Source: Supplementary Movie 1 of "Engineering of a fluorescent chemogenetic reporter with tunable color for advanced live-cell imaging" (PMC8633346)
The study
The authors engineer pFAST, a variant of the small protein tag FAST. These tags bind added small-molecule chromophores that are essentially non-fluorescent unless bound. The authors test the tag in cultured cells and chicken embryos.

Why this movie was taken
It compares the two tags in tissue. H2B-FAST and H2B-pFAST (histone H2B fusions) were electroporated into opposite sides of the same neural tube at embryonic day 2, each with H2B-EGFP to monitor electroporation. The neural tube was dissected 24 h later and imaged live on a spinning-disk confocal while the chromophore HBR-3,5DOM was added successively at 0.1, 1 and 10 µM. Left column: H2B-FAST side; right: H2B-pFAST side. Top row (red): HBR-3,5DOM signal; bottom row (white): H2B-eGFP. The header prints concentration and minutes; the clock probably restarts at each addition (not certain). The methods give 2- or 3-min intervals for live imaging. Scale is not given here.

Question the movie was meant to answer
How does HBR-3,5DOM signal on each side of the neural tube change with time and chromophore concentration, and how do the two tags compare?

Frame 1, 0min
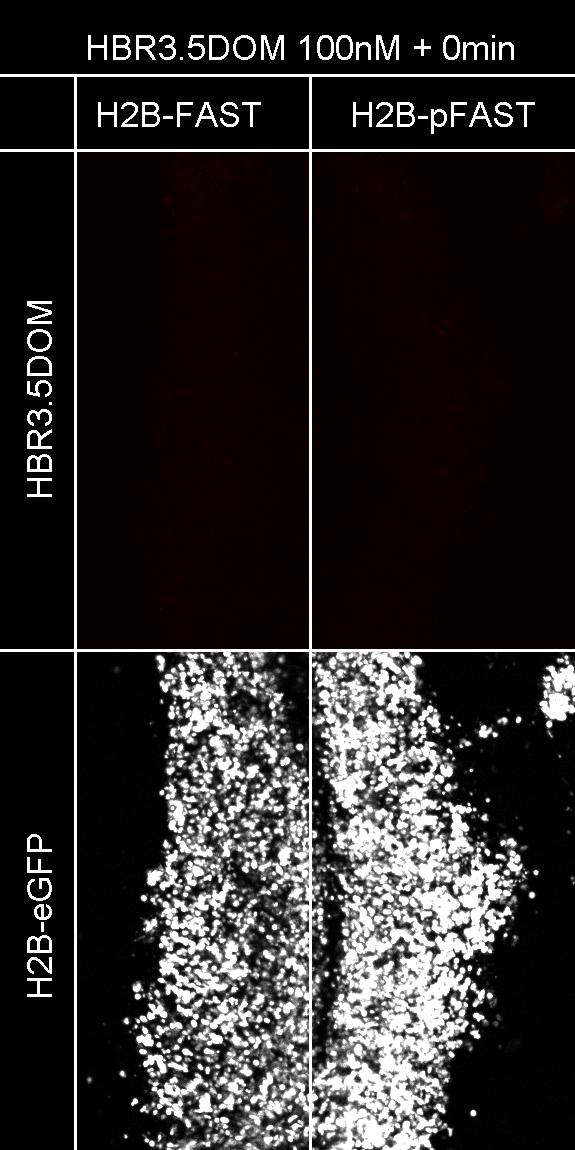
The two halves of this embryonic chick neural tube carry different tags under a matched design: neuroepithelial cells flanking the narrow dark slit, probably the lumen, express H2B-FAST on one side and H2B-pFAST on the other. H2B builds each tag into nucleosomes, so both sit on chromatin. The co-electroporated H2B-EGFP matures its own chromophore and glows without any additive, and it marks densely packed nuclei in both walls, so both sides were well transfected. The match is not exact, because the pFAST wall is already denser and brighter in H2B-EGFP; many nuclei are also saturated, so this signal confirms delivery better than it measures dose. The labelled cells lying outside the pFAST wall could be emigrating neural crest or tissue displaced by dissection.

FAST and pFAST are dark until HBR-3,5DOM crosses the cell membranes, enters the nucleus and is held rigid in the protein's pocket, which makes it fluoresce. Binding is reversible, so signal should depend on tissue penetration, free chromophore, affinity and tag level; the stepwise additions test whether pFAST fills at lower doses.

At 0 min of 100 nM, almost no tag is lit on either side despite abundant expressing nuclei. The trace signal could be first binding, autofluorescence or EGFP bleed-through, so neither tag yet has an advantage.

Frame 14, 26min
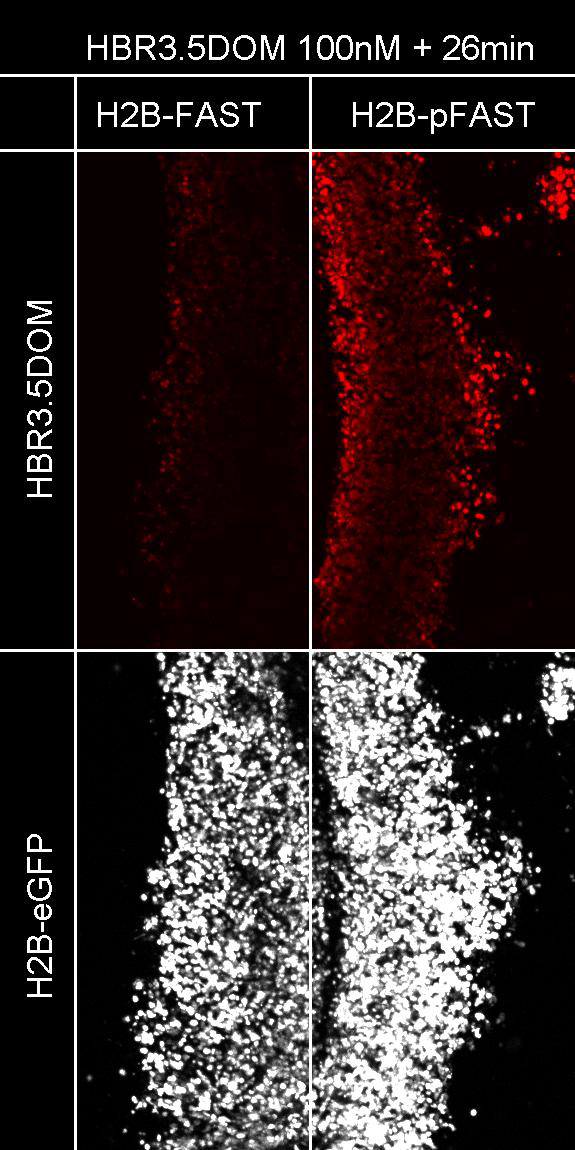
HBR-3,5DOM is now reaching the chromatin-bound tags, and pFAST captures it far better than FAST at 100 nM. Neither tag responds through 8 min, so the earlier trace signal was probably background rather than first binding. The isolated cells outside the pFAST wall light first, by 12 min. By 18 min nuclei at both borders of that wall follow, and they keep brightening to 26 min while the middle lags.

This outside-in order points to chromophore supply as the limit: binding in cultured cells takes seconds, but here the dye must cross packed neuroepithelium, and abundant pFAST near each surface probably traps it on the way in. The luminal border lights strongly, so the dye reaches the lumen, yet FAST nuclei facing it stay nearly dark and only the outer FAST edge glows faintly. That fits FAST's weaker, roughly micromolar affinity, although unequal access or expression could contribute. H2B-EGFP stays steady, arguing against new expression or a focus shift. Without a plateau, this is not yet equilibrium.

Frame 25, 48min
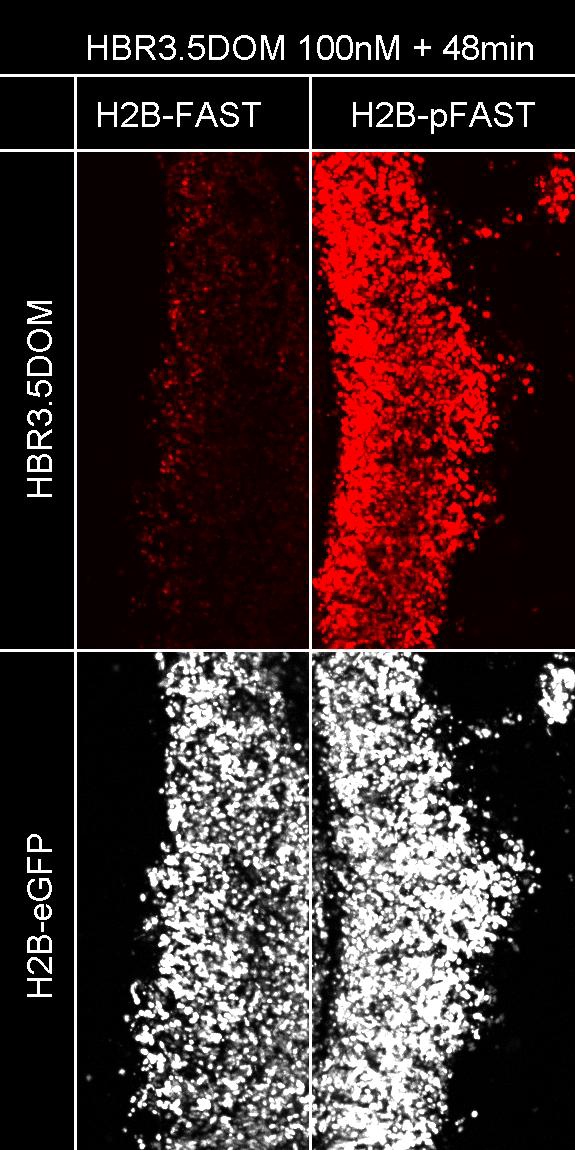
HBR-3,5DOM has now loaded most of the pFAST wall, while FAST stays largely empty. pFAST nuclei fill from both surfaces inward: the bright luminal and outer bands widen through about 36 min, interior nuclei brighten strongly by 40-44 min, and only patches of the mid-wall still lag at 48 min. This inward front supports diffusion with trapping, in which newly arriving dye probably passes deeper once superficial sites approach occupancy. Steady H2B-EGFP again argues against new synthesis or refocusing.

The isolated pFAST cells outside the wall, lit first, barely change now, consistent with local equilibrium, though display clipping could hide further gain there and in the luminal band.

FAST nuclei gain only slightly, mostly at the outer edge. Weaker binding should trap less dye and so slow penetration less, so poor occupancy at 100 nM is likelier than delayed entry alone. The pFAST wall might also act as a sink that depletes dye from the lumen, which this movie cannot exclude.

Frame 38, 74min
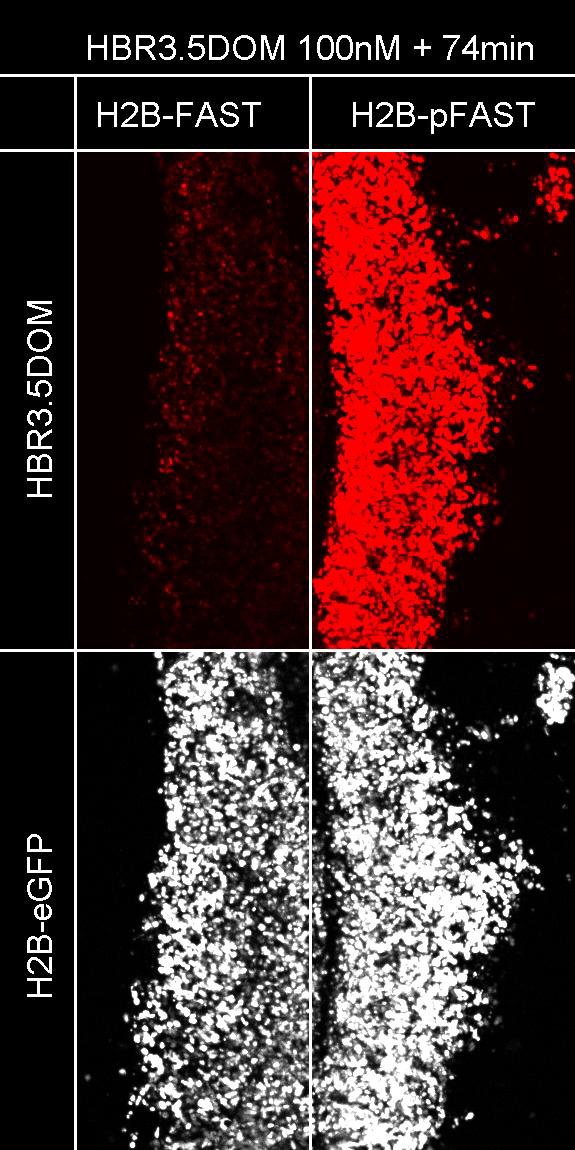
HBR-3,5DOM has now reached pFAST through the full thickness of the neuroepithelium. The dim mid-wall patches shrink from 48 min and are nearly gone by about 60-66 min; filling then slows, although mid-wall nuclei still edge up to 74 min. The inward fronts have met, and the small gaps that remain are probably unlabelled cells or spaces between nuclei. The slowdown suggests that pFAST is nearing a steady state at 100 nM, but so many nuclei are at the display limit that further binding could go unseen.

FAST is levelling off far below pFAST. Its outer nuclei do not brighten over these 26 min, while inner and luminal ones gain faintly until about 64 min. Without a larger rise as pFAST's uptake wanes, slow entry alone is an unlikely explanation for FAST's dimness. Weak binding fits better: with the published dissociation constant of 0.97 µM (PMC5618792), simple binding predicts only about a tenth of FAST occupied at 100 nM free dye. Yet the outer FAST nuclei stay clearly brighter than the interior despite similar H2B-EGFP, so free dye may remain lower inside the tissue, and lasting depletion by the tags is still possible. H2B-EGFP stays steady on both sides, so the FAST cells have not lost their chromatin label.

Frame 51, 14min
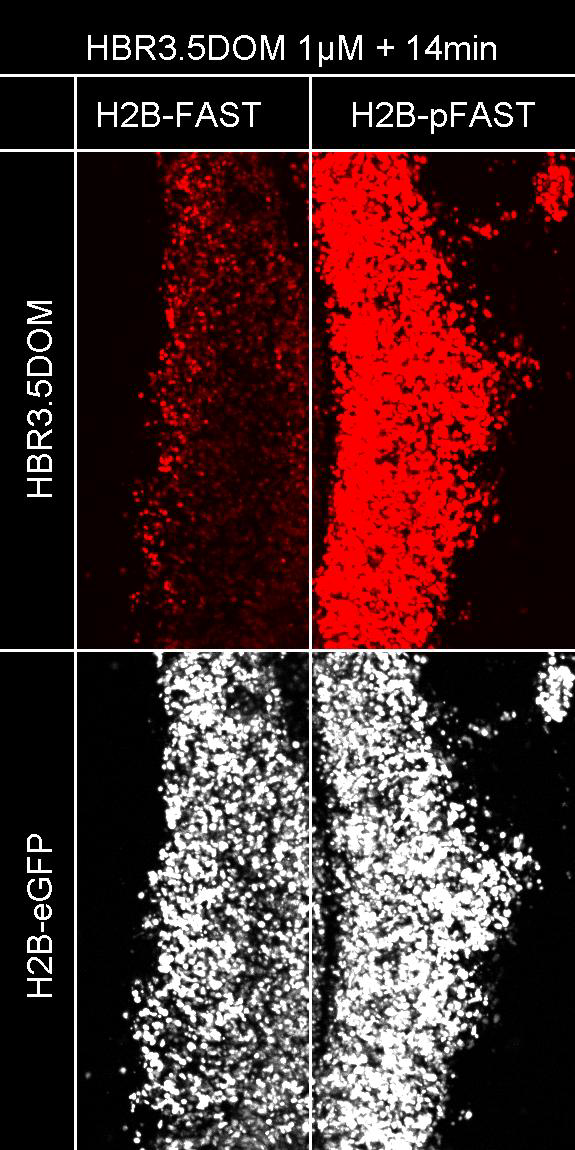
Both tags are now binding more HBR-3,5DOM in response to the tenfold higher dose. FAST nuclei stay flat from 74 to 84 min at 100 nM, supporting a low-occupancy steady state, and the clock then restarts at 1 µM. They remain flat through 6 min, edge up by 10 min and clearly brighten by 14 min, most at the outer surface, more faintly along the lumen and least in the middle. The lag and surface-first order echo pFAST's first loading, so dye delivery probably sets the timing here too.

This response shows that the FAST side carries functional tag and that dye supply, not absent reporter, kept it dim. It fits weak affinity, although more dye could also overcome a pFAST sink. FAST is still filling, so its final occupancy at 1 µM cannot be judged yet.

pFAST responds as well, so 100 nM had not filled it. The isolated pFAST cells, where fewer nuclei are clipped, brighten from about 8-10 min and are roughly 30% above their 100 nM level by 14 min, and the wall rises at about the same time at every depth rather than as an inward front. With most pFAST sites probably occupied already, newly arriving dye should be held up less on its way in. Steady H2B-EGFP on both sides argues against new expression or refocusing.

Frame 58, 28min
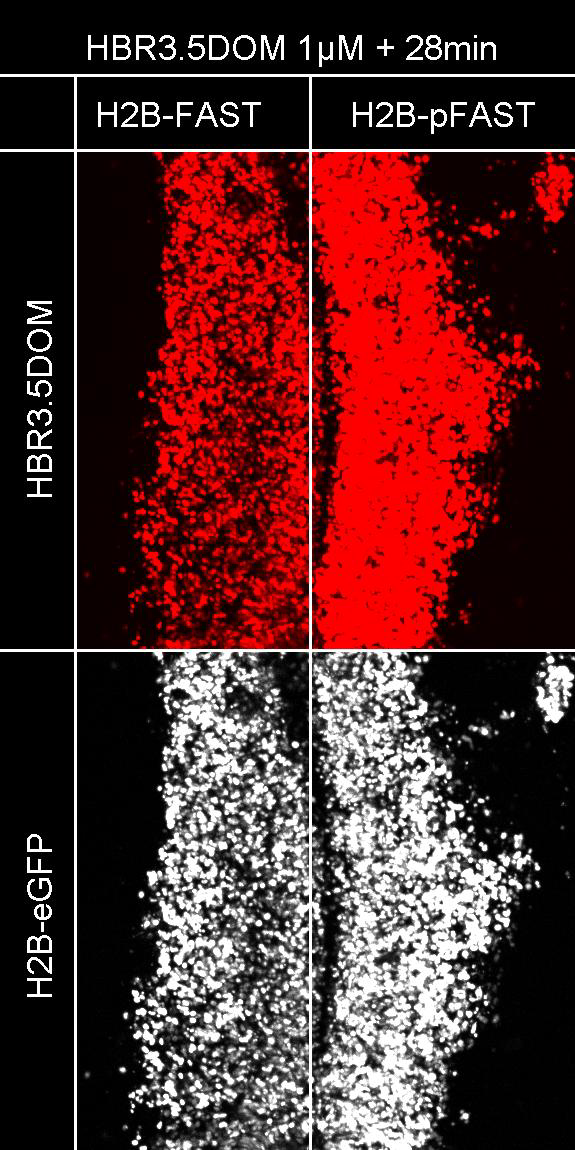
HBR-3,5DOM now reaches FAST through the full depth of its wall, so 1 µM lights nuclei that 100 nM left nearly dark. Outer and luminal nuclei stay ahead, the interior brightens most steeply from about 16 to 24 min, and gains are smaller by 28 min, with only mid-wall patches still dimmer. This again fits dye entering from both surfaces. FAST fills faster than pFAST did at 100 nM, reaching half its final signal by about 16-24 min instead of 26-44 min, probably because the supply is tenfold larger and weaker binding traps less dye on the way; a pFAST wall already loaded may also draw less from the lumen.

FAST may be approaching a new steady state, which simple binding with a roughly micromolar dissociation constant would put near half occupancy. Brightness alone cannot confirm that.

pFAST completes its own second rise sooner than FAST, levelling off by about 22-26 min as small dim gaps in the wall shrink. The isolated cells, which are little affected by glow from clipped neighbours, settle about 40% above their 100 nM level, so the extra binding is real and 100 nM left a substantial share of pFAST sites empty. Most nuclei inside the pFAST wall are now at the display limit, so their gain is underestimated. H2B-EGFP does not rise on either side, so the gains reflect binding rather than new protein.

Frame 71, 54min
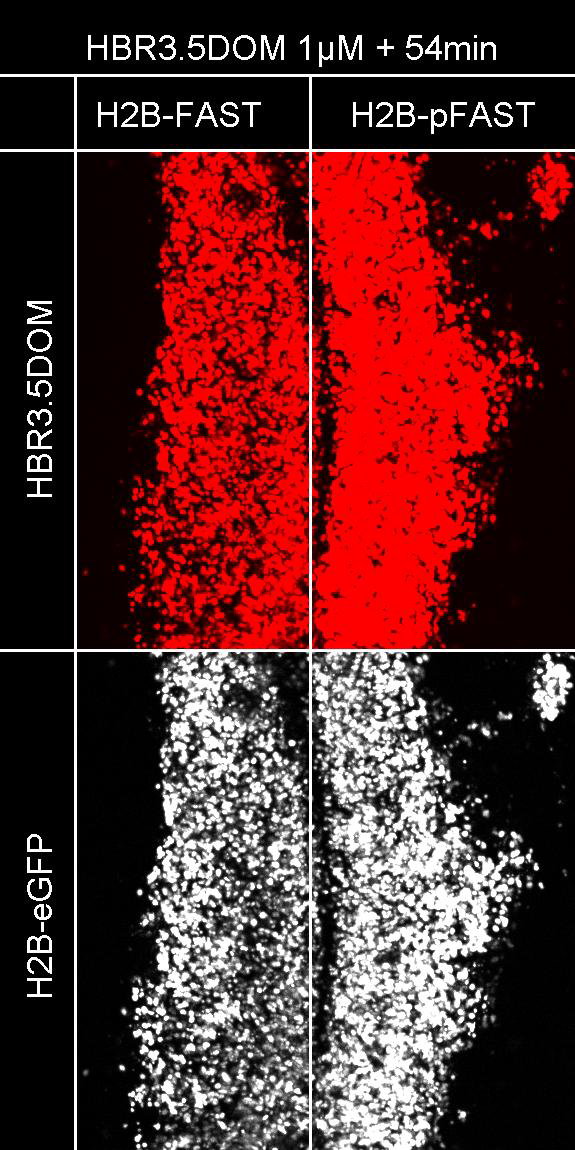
HBR-3,5DOM finishes spreading through the FAST wall, and binding then settles toward a steady state at 1 µM. The lagging mid-wall nuclei keep brightening until about 36-42 min and largely catch up with those at the outer and luminal surfaces; from 46 to 54 min the pattern barely changes. With the depth gradient gone, dye delivery is probably no longer the main limit, and reversible binding now sets the signal.

Above tissue background, FAST nuclei are at least six times brighter than their 100 nM plateau at the outer surface and about elevenfold or more in the middle, and clipping makes these minimum values. Simple binding predicts five- to sixfold, so free dye inside the tissue at 100 nM was probably below the nominal dose, unless the display is not linear. Capture by abundant tag could cause such a shortfall.

FAST nuclei still stand apart while pFAST nuclei merge into a nearly continuous sheet. Partial occupancy would explain part of this, but H2B-EGFP is also sparser and weaker in the FAST wall, so lower expression probably contributes. Many FAST nuclei now reach the display limit, so the plateau could hide slow gains. A further rise at 10 µM would show that sites remained empty.

pFAST shows no further gain, and its persistent small gaps fit unlabelled cells or spaces between nuclei. H2B-EGFP stays broadly steady.

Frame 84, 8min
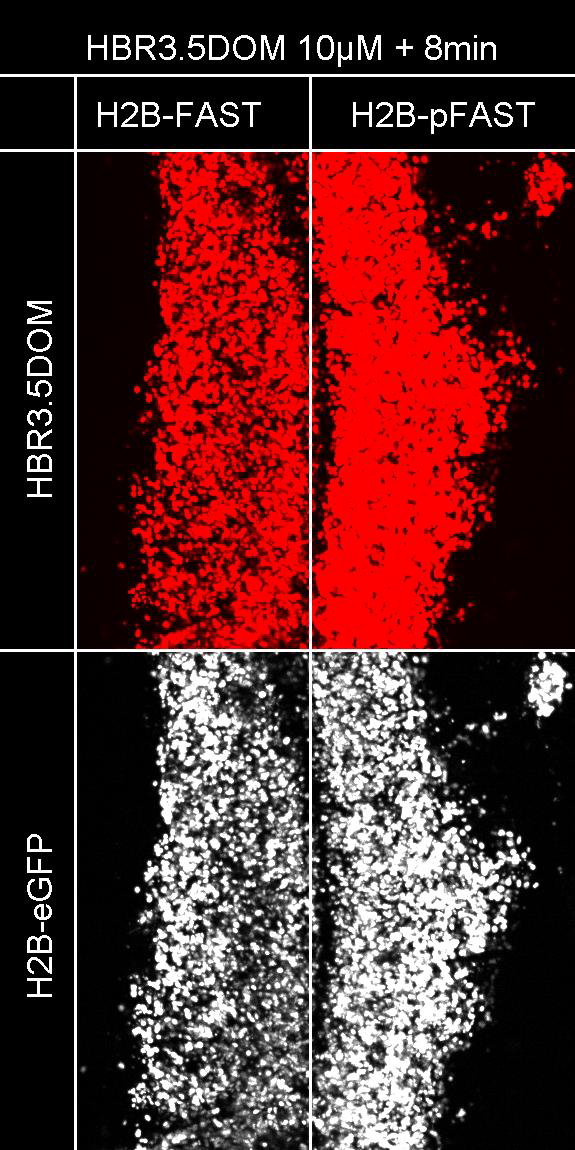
FAST holds a steady state at 1 µM and has not visibly responded to the next tenfold rise in HBR-3,5DOM. Its nuclei keep the same overall brightness from 54 to 70 min, with no remaining inward front, which strengthens the reading that reversible binding rather than delivery had come to set their signal. The clock then restarts at 10 µM, and through 8 min neither the outer nor the luminal FAST nuclei gain clearly.

This does not yet show that FAST is full. At 1 µM its nuclei stayed flat for about 6 min, so the new dose may still be crossing the tissue, and many nuclei already sit at the display limit, where further binding would be hidden.

pFAST remains a nearly continuous sheet with the same small gaps, as expected if its sites are almost all occupied after the rise at 1 µM. The spaces between nuclei and the lumen also stay dark on both sides, so free dye adds little visible background so far. H2B-EGFP is broadly steady.

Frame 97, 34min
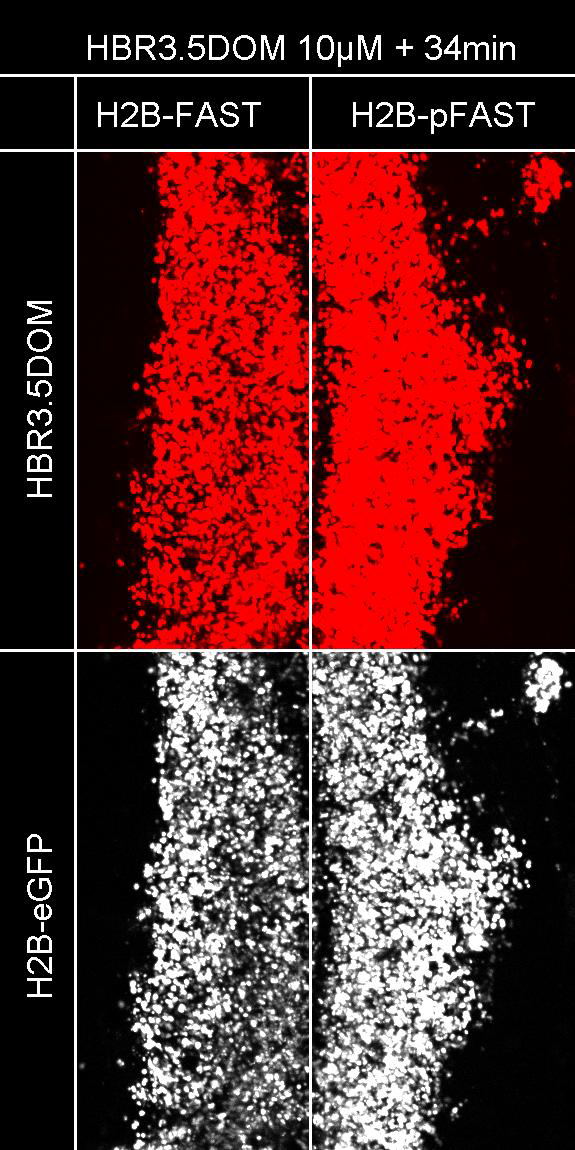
FAST is now binding more HBR-3,5DOM at 10 µM, so it was not full at 1 µM. The gain is late and modest: FAST nuclei stay flat through about 16 min, begin to rise at 18-20 min and are clearly brighter by 22-26 min, then by 34 min merge into larger lit patches as dimmer nuclei between them brighten, including in the middle and inner wall. No clear surface-to-interior front appears, perhaps because the larger supply crosses the tissue more evenly, or because nuclei at the display limit hide one. A longer lag than at 1 µM is unexpected for a larger supply, so mixing or the moment of addition may not coincide with the clock's zero.

Simple binding with a roughly micromolar dissociation constant would raise occupancy from about half to nine tenths, less than a doubling, which fits this small step. Nonspecific dye could add some signal, but the lumen and surrounding space stay nearly dark, favouring tag binding.

pFAST gains only slightly, seen best in the isolated and outermost cells, and keeps its small gaps, as expected near saturation. FAST still looks less continuous, though its sparser H2B-EGFP may contribute. H2B-EGFP does not rise, and falls slightly in the inner FAST wall, arguing against new protein.

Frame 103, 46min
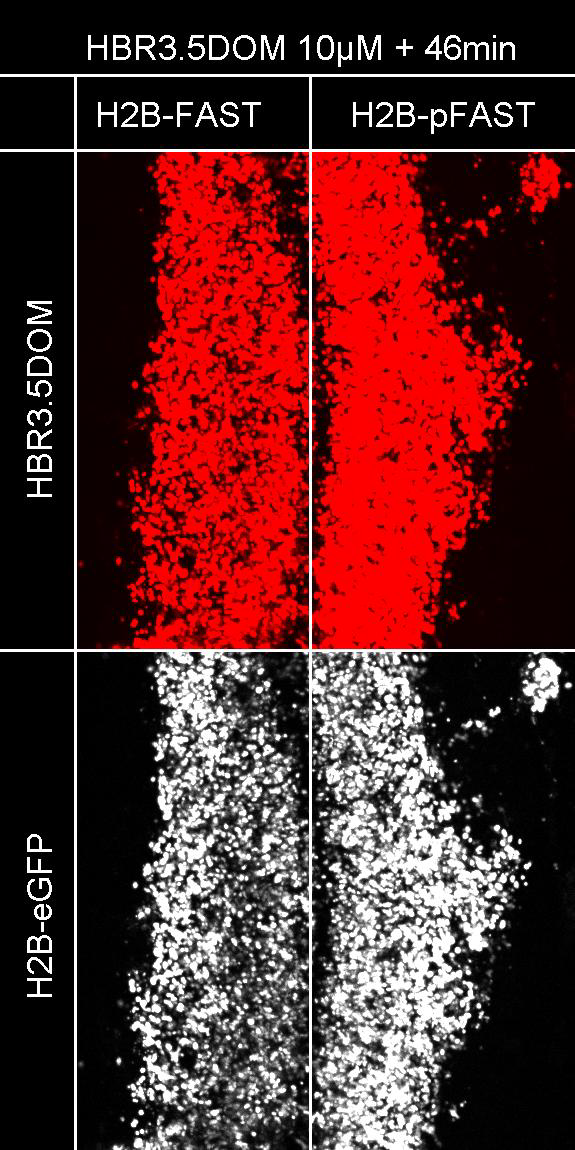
FAST is settling toward a steady state at 10 µM. Its nuclei gain at most slightly from 34 to 46 min, as some dim spaces between lit nuclei narrow, and no inward front appears. Most of the binding that this display can reveal is therefore complete, in line with the predicted occupancy of about nine tenths, though clipping could still hide slow gains.

The remaining gaps probably hold little or no tag. A conspicuous dark spot in the outer FAST wall is also empty of H2B-EGFP, and it stays dark at 10 µM, as does the lumen. HBR-3,5DOM thus still reports mainly tagged nuclei, without strong nonspecific staining.

pFAST shows no clear change, and H2B-EGFP is at most slightly weaker in the inner FAST wall. FAST nuclei are now at least as bright as pFAST nuclei of similar H2B-EGFP were at 100 nM, so roughly a hundredfold more dye was more than enough to make up the difference. FAST still forms a somewhat less continuous sheet than pFAST did then, but its H2B-EGFP is also sparser, so lower expression probably explains most of that remaining gap and the texture alone says little about affinity.

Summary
Neuroepithelial cells carry FAST or pFAST on chromatin through H2B. Neither tag shines until HBR-3,5DOM crosses the tissue and binds reversibly, so delivery sets the timing and affinity largely sets the final occupancy.

At 100 nM, both walls stay dark through 8 min. Isolated pFAST cells outside the wall light by 10-12 min, then pFAST nuclei at the outer and luminal surfaces by 18 min. The signal fills inward, reaching most of the wall by 48 min and nearly all by 60-66 min, and still creeps up to 84 min. FAST gains only a faint glow, first and strongest at its outer edge, and levels off by about 64 min.

At 1 µM, FAST nuclei brighten from about 10 min, again surfaces first, fill the mid-wall by 36-42 min and stay flat to 70 min. pFAST also rises, from about 10 min to a new plateau by 22-26 min at every depth; its isolated cells end about 40% brighter. At 10 µM, FAST rises modestly from about 18-20 min and nearly levels off by 46 min, while pFAST gains only slightly. H2B-EGFP stays level or falls somewhat, so the gains reflect binding rather than new tag.

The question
HBR-3,5DOM signal rises with time and dose on both sides, but pFAST lights at far lower concentration: its wall is bright by 48 min at 100 nM, when FAST is nearly dark. Among nuclei of similar H2B-EGFP, pFAST is roughly tenfold brighter at the end of 100 nM. FAST needs 1 µM to light throughout (28 min) and gains further at 10 µM (46 min), when its nuclei at least match pFAST's 100 nM brightness. pFAST gains clearly at 1 µM and little at 10 µM.

The movie answers clearly that pFAST performs better at low dose, consistent with tighter binding than FAST's 0.97 µM dissociation constant (PMC5618792). It answers only partly how large the difference is. Display clipping hides pFAST's true plateau, free dye in the tissue at 100 nM may be below nominal, the doses are cumulative, the pFAST side carries more H2B-EGFP, tag levels are not measured directly, and only one neural tube is shown.

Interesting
1. pFAST fills inward over about an hour at 100 nM, with half-rise near 44 min in mid-wall. FAST's faint mid-wall signal reaches half-rise at 34-38 min at the same dose, and at about 24 min at 1 µM. Tagged chromatin may trap dye and slow its own staining. I am fairly confident of the front, less of trapping, because the walls differ in tag level and dose alone matters: in the study's reversal movie, tenfold more dark competitor also acts much sooner. Comparing sparse and dense pFAST expression at one dose, with unsaturated imaging, would test it.

2. A thin strip of H2B-EGFP nuclei across the lumen from the pFAST wall stays nearly dark at 100 nM and lights at 1 µM. These are probably FAST cells sharing the same luminal dye, which would argue against unequal access. Confidence is moderate; a local pFAST sink remains possible, and FAST's six- to elevenfold or larger rise from 100 nM to 1 µM, more than simple binding predicts, hints at such depletion. Swapping sides, or electroporating FAST alone, would test this.

3. H2B-EGFP falls by about 15-20% in the middle and luminal FAST wall and the luminal pFAST wall by the end, while outer nuclei hardly change. Uniform photobleaching would not spare the outer cells; slow tissue or focus drift, cell rearrangement or energy transfer to bound dye could contribute. Confidence is low; dye-free imaging and EGFP lifetime measurements would separate them.

